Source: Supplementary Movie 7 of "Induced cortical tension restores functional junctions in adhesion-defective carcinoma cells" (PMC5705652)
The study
The authors work with HT29 cells, a colon carcinoma line whose cells associate loosely in culture. They treat them with nocodazole, a drug that depolymerises microtubules, deplete individual proteins with siRNA, and examine actin, myosin and junction proteins.

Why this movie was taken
It is a laser ablation test in HT29 cells depleted of vinculin, an actin-associated protein. Supplementary Movie 6 is the corresponding test without vinculin depletion. The cells express Lifeact-EGFP, which labels F-actin (shown as white on black), and had 10 µM nocodazole for 1 h before imaging. A 349-nm UV laser was applied to one Lifeact-EGFP-labelled, actin-based protrusion at the point marked by the yellow arrowhead. Single panel, confocal, 60x oil lens; one frame per second for about 10 s (the file has 9 frames). No clock or scale bar is visible in the frames supplied, and which side is cell cortex and which is junction is not labelled.

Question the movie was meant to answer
What, if anything, happens to the targeted actin structure on either side of the laser point, and is there evidence that it was under mechanical tension?

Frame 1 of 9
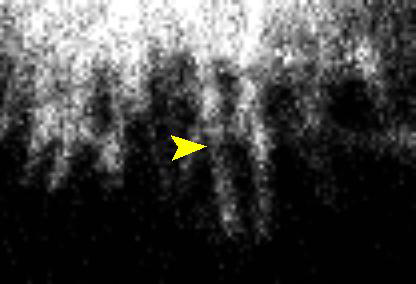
These HT29 cells carry dense F-actin, reported by Lifeact-EGFP, from which finger-like actin protrusions extend. In other epithelia, such bundles can link to cadherin junctions through α-catenin, and myosin II pulling on them stretches α-catenin so that vinculin binds and reinforces the link. Nocodazole typically raises this contractility, because depolymerising microtubules release GEF-H1, which activates RhoA and then myosin. Here vinculin is depleted, so the question is whether a protrusion formed without it still carries load. Cutting it is the test: a bundle under tension should snap apart within seconds, both stumps retracting if both ends are anchored and pulled, whereas a slack bundle should gap only where filaments are destroyed.

At this moment the cell has several roughly parallel protrusions of unequal length reaching from the actin-rich mass into an actin-poor zone. The targeted one can be followed past the arrowhead to a brighter distal end, beside a similarly long neighbour that serves as an uncut control. Its actin is already faint at the arrowhead, either because the bundle is thin or out of focus there or because the pulse has begun; one frame cannot separate these. Nor does shape alone reveal tension, or which end is junctional, so the coming displacement of the two segments is the evidence to follow.

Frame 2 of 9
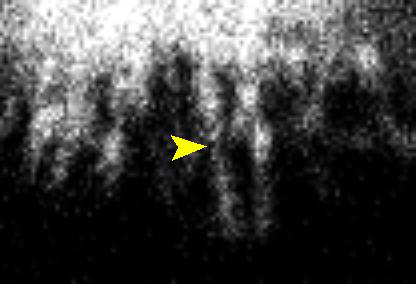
The targeted protrusion holds its position over this second and is still one continuous bundle. Its thick stretch nearer the actin-rich mass thins just above the arrowhead, and the stretch passing the arrowhead carries about nine tenths of the Lifeact-EGFP signal of the distal stretch, far above the dark surroundings. The spot has neither widened nor faded, so it looks like a step down from a thick base to a thinner shaft, not a fresh cut, though a weak or partial cut cannot be excluded.

The uncut neighbour and the shorter protrusions also keep their places. Their changes in brightness and outline are similar to those along the target, so they are probably noise or slight focus changes rather than actin remodelling.

A severed bundle under load would normally begin to recoil within about a second. Because this movie does not mark when the pulse fires, the lack of recoil may simply mean the bundle is still intact, and it does not yet show that vinculin-depleted protrusions are slack.

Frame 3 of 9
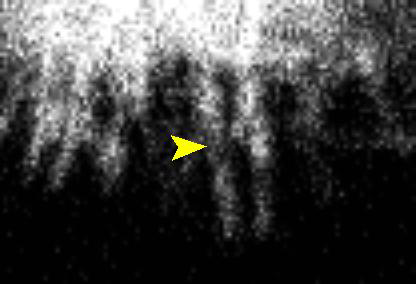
The targeted protrusion is still intact and still. Its tip keeps its position, the thick stretch nearer the actin-rich mass ends where it did, and the stretch beside the arrowhead carries as much Lifeact-EGFP signal as in the two seconds before. It looks a little more diffuse there, but without a loss of F-actin signal, so neither a cut nor bleaching has yet begun at a detectable level.

The neighbour and the shorter protrusions farther along the edge also hold their tips. Small differences in how sharply they stand apart are better explained by noise or a slight focus shift than by new actin assembly within one second.

Three seconds' worth of frames therefore give a stable baseline: without vinculin and with microtubules depolymerised, these cells can hold long actin protrusions without visible drift. That steadiness is what a bundle under balanced pull would show, but a slack one would look the same, so its tension remains untested until its continuity is broken.

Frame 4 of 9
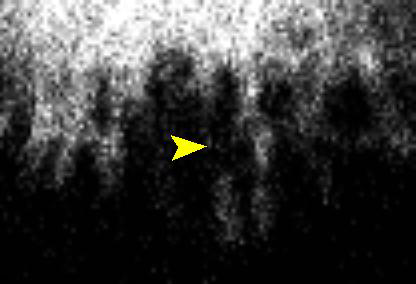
The laser has now very probably severed the targeted protrusion: an F-actin-poor gap separates the distal segment from the actin-rich mass. The pulse most likely fired between these frames, so the earlier stillness describes an uncut bundle, not a slack one.

The response is lopsided. The gap reaches nearly twice as far toward the mass as toward the tip, while the tip keeps its place to within a few percent of the segment's length. The near stump may have recoiled under myosin-driven tension, but it lost about 85% of the Lifeact-EGFP signal along its outer part and shows no bright, compacted end, so destruction or bleaching of filaments could account for some or all of this. The distal segment has also lost about half its signal. The uncut neighbour dims by some 40% beside the laser point, but the shorter protrusions farther along by only about a tenth, so collateral bleaching or damage around the pulse fits better than a focus shift alone.

The steady tip gives no sign of a strong pull from the far end, but adhesion or drag could hold it. Vinculin loss is not needed to explain it: in the matching cut in a vinculin-containing cell (Supplementary Movie 6), the gap also opens mainly toward the mass and the distal piece stays put.

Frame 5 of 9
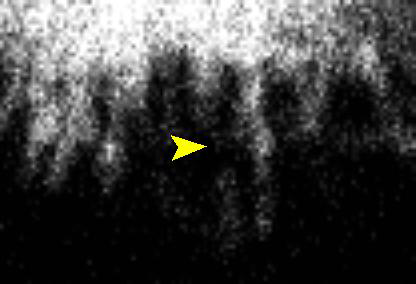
The cut in the targeted protrusion persists, with the F-actin-poor gap at the arrowhead slightly darker than before. The uncut neighbour brightens again nearer the actin-rich mass but stays at only about 60% of its earlier Lifeact-EGFP signal level with the laser point, and the shorter protrusions barely change. Some of the neighbour's loss is therefore lasting and local, as expected if the pulse damaged or bleached F-actin beside its target, so it is an imperfect control for brightness though still continuous.

The stump nearer the mass ends at nearly the same level as a second ago. Elastic recoil is usually fastest just after severing, so the near side either did most of its retracting within the first second or lost its end to destruction or bleaching.

The distal segment fades again, to about a third of its signal before the cut, without shortening. Its cut filaments may be depolymerising, or it may be tilting out of focus. It does not pull back from the gap by a clear amount, so any tension released toward its far end is small, or adhesion and drag resist it.

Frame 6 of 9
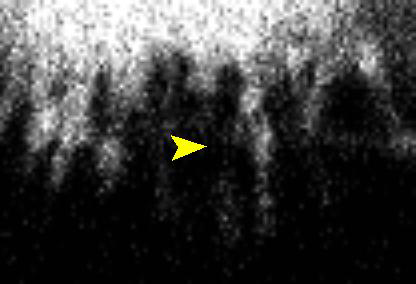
The cut bundle stays open for a third frame, with no F-actin rebuilt across the gap. Lifeact binds F-actin only with micromolar affinity (PMC7717565), so bleached probe on intact filaments would probably be replaced fairly quickly, and in other work GFP-actin bundles were judged severed, not bleached, because signal failed to return, though over a longer 30 s (PMC11518831). The continued darkness therefore favours true severing.

The stump on the actin-rich side has a slightly cleaner, blunter end as faint signal beyond it drops away. This could be slow, viscous retraction or loss of damaged filaments, but the shift is close to the flicker in the uncut protrusions, so I would not call it renewed recoil.

The distal segment is still faint, and its tip and cut end hold their positions. Two seconds after the probable cut, most stored elastic tension should already have shown itself, so this side probably carried little net pull, or is held by adhesion to its surroundings. The distal piece stays put in the same way after the matching cut in a vinculin-containing cell, so weak coupling caused by vinculin loss is not the obvious explanation.

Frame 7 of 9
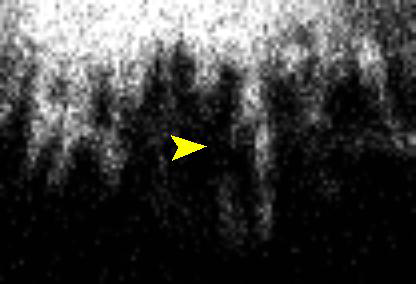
About three seconds after the probable cut, the severed bundle is changing only slowly, and the F-actin-poor gap at the arrowhead is still open. The stump nearer the actin-rich mass keeps a blunt end, but that end has crept back a little since the cut, by less than a tenth of the distance opened in the first second. A large, fast loss followed by slow creep is what a viscoelastic bundle gives when tension is released, and gradual filament loss from the cut end would look similar. The vinculin-containing cell shows the same two-step pattern on this side.

The distal segment is still there, with its tip in about the same place, and its Lifeact-EGFP signal is slightly clearer and more spread out than a second ago. It may be a slack bundle whose filaments are splaying, but a small focus change would look similar, because the uncut neighbour's far part brightens in the same frame.

An isolated fragment that stays put carries little net pull from its far end, or is held by adhesion. Because its counterpart behaves likewise with vinculin present, this steadiness cannot be read as a sign of vinculin loss.

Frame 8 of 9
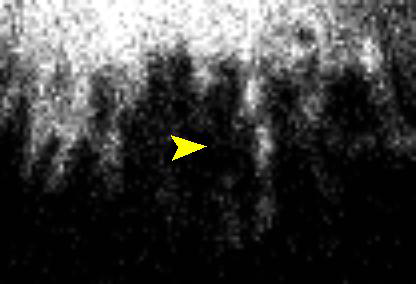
About four seconds after the probable severing, the cut bundle is mechanically quiet except for slow creep on one side. The F-actin-poor gap remains open. The stump on the actin-rich side is narrower but as bright at its base, and its end has slipped back by about an eighth of the first-second loss in total, too gradually to see between neighbouring frames. The actin edge in the adjacent bay moves by a similar amount, so part of this may be a shift of the cell margin rather than of the stump alone.

The distal segment has faded to a sparse trace, with its tip still near its earlier position. The far part of the uncut neighbour fades too in this second, so bleaching or a focus change contributes now. Over the whole time since the cut, though, the fragment has lost far more signal than its neighbour, which suggests that F-actin or its label is lost specifically from the isolated piece.

Stillness this long makes delayed large recoil of the far side unlikely. That side either held little releasable tension or is restrained by adhesion or drag. The slow creep of the near stump suggests residual pull toward the mass or filament loss from its end, which this recording cannot separate.

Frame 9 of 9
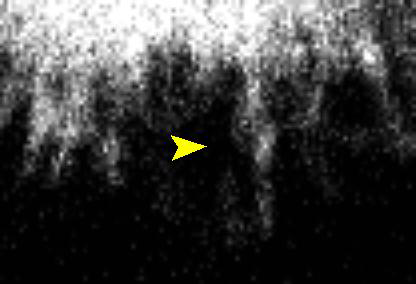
The severed bundle ends the movie about five seconds after the probable cut still open and unrepaired, with its two sides behaving differently. The stump joined to the actin-rich mass shortens again, by about as much in this second as in the previous four, and its base dims. Frames elsewhere dim too, but less. Slow retraction drawn by myosin, or filament loss from the cut end, could do this, and there is no later frame to confirm it.

The distal fragment survives as a faint trace at about a fifth of its signal before the cut. Its tip, if anything, now lies slightly farther out, by about a twentieth of its length, while the neighbour's tip does not move. This could be a weak release toward the far end or fraying of loosened filaments. The neighbour remains continuous, though dimmer beside the laser point, so the lasting break is specific to the target.

Overall, the movie fits retraction mainly toward the actin-rich mass, with little if any recoil at the far end. A vinculin-containing cell gives the same asymmetry after its cut, so here the lopsided response more likely reflects how these protrusions are built or anchored than vinculin loss. Adhesion, drag and direct laser damage remain alternatives.

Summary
HT29 cells bundle F-actin into protrusions that can transmit myosin pull. In other epithelia, α-catenin links such bundles to cadherin and vinculin reinforces the link under load. Nocodazole typically raises contractility through GEF-H1 and RhoA (PMC7399486), so cutting a protrusion without vinculin tests whether it still carries tension.

From 0 to 2 s (frames 1–3), the targeted protrusion was stationary and continuous past the arrowhead. By about 3 s (frame 4), an F-actin-poor gap had opened, so the pulse very probably cut the bundle between 2 and 3 s. The gap reached nearly twice as far toward the actin-rich mass as toward the tip. The near stump then crept back slowly to about 7 s (frame 8), by about an eighth of the first loss, and by a similar amount again at 8 s (frame 9). The distal piece faded to about a fifth of its signal, with its tip in place or slightly farther out. The gap never closed. The uncut neighbour stayed continuous but lost about 40% of its signal beside the laser point. Myosin pull toward the mass probably shortened the near stump, although laser damage could contribute.

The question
The movie answers this partly. Frames 3 to 5 bracket the change: a continuous bundle becomes an open gap extending farther toward the actin-rich mass than toward the tip. Frames 7 to 9 show the near stump ending farther back, while the distal piece remains as a faint fragment without clear recoil.

This suggests some tension on the mass side and little visible release on the distal side. In the vinculin-containing cell (Supplementary Movie 6), the cut also opens mainly toward the mass, the near stump jumps back and then creeps, and the distal piece stays in place and dims. These two single cuts therefore give no sign that vinculin loss made the distal end less loaded, and suggest that a protrusion can be built and pulled from the mass side without it. Likewise, in endothelial cells, actin organisation at tensile junctions was not perturbed by vinculin absence (PMC4661603). Bleaching or filament destruction could mimic retraction, adhesion could hold the fragment, and one cut per condition cannot exclude a difference in size or frequency.

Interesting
1. The distal fragment loses about half its signal at the cut and continues to fade, to about a fifth by the end, while the far part of its neighbour loses little (frames 4–9). Its filaments may disassemble once separated from the mass, or it may bleach or tilt out of focus. Moderate confidence that the loss is specific, low confidence in disassembly. In the vinculin-containing cell the distal piece keeps nearly half its signal, so loss of vinculin might speed the decay. Repeated cuts in both conditions, with fast z-stacks and a second actin label, would test this.

2. The uncut neighbour keeps its tip when the target is cut, but its shaft nearer the mass dims and its signal shifts slightly away from the cut (frames 4–9). Adjacent protrusions may carry load independently and only share collateral laser damage, or a lateral link between them may have been released. Moderate confidence in the stable tip, low in the interpretation. Cutting several neighbours in sequence with a smaller laser spot could test it.

3. The near stump shortens in two phases, a loss within one second and then slow creep (frames 4–9). Viscoelastic release, slow myosin-driven shortening or cut-end depolymerisation could explain it; in worm actin bundles, slow shortening after the first retraction was set aside as possible depolymerisation (PMC11518831). Moderate confidence in the creep, low in its cause and in the larger last step, which rests on one dimmer frame. Longer recordings with blebbistatin, a myosin inhibitor, or jasplakinolide, an actin stabiliser, would distinguish them.

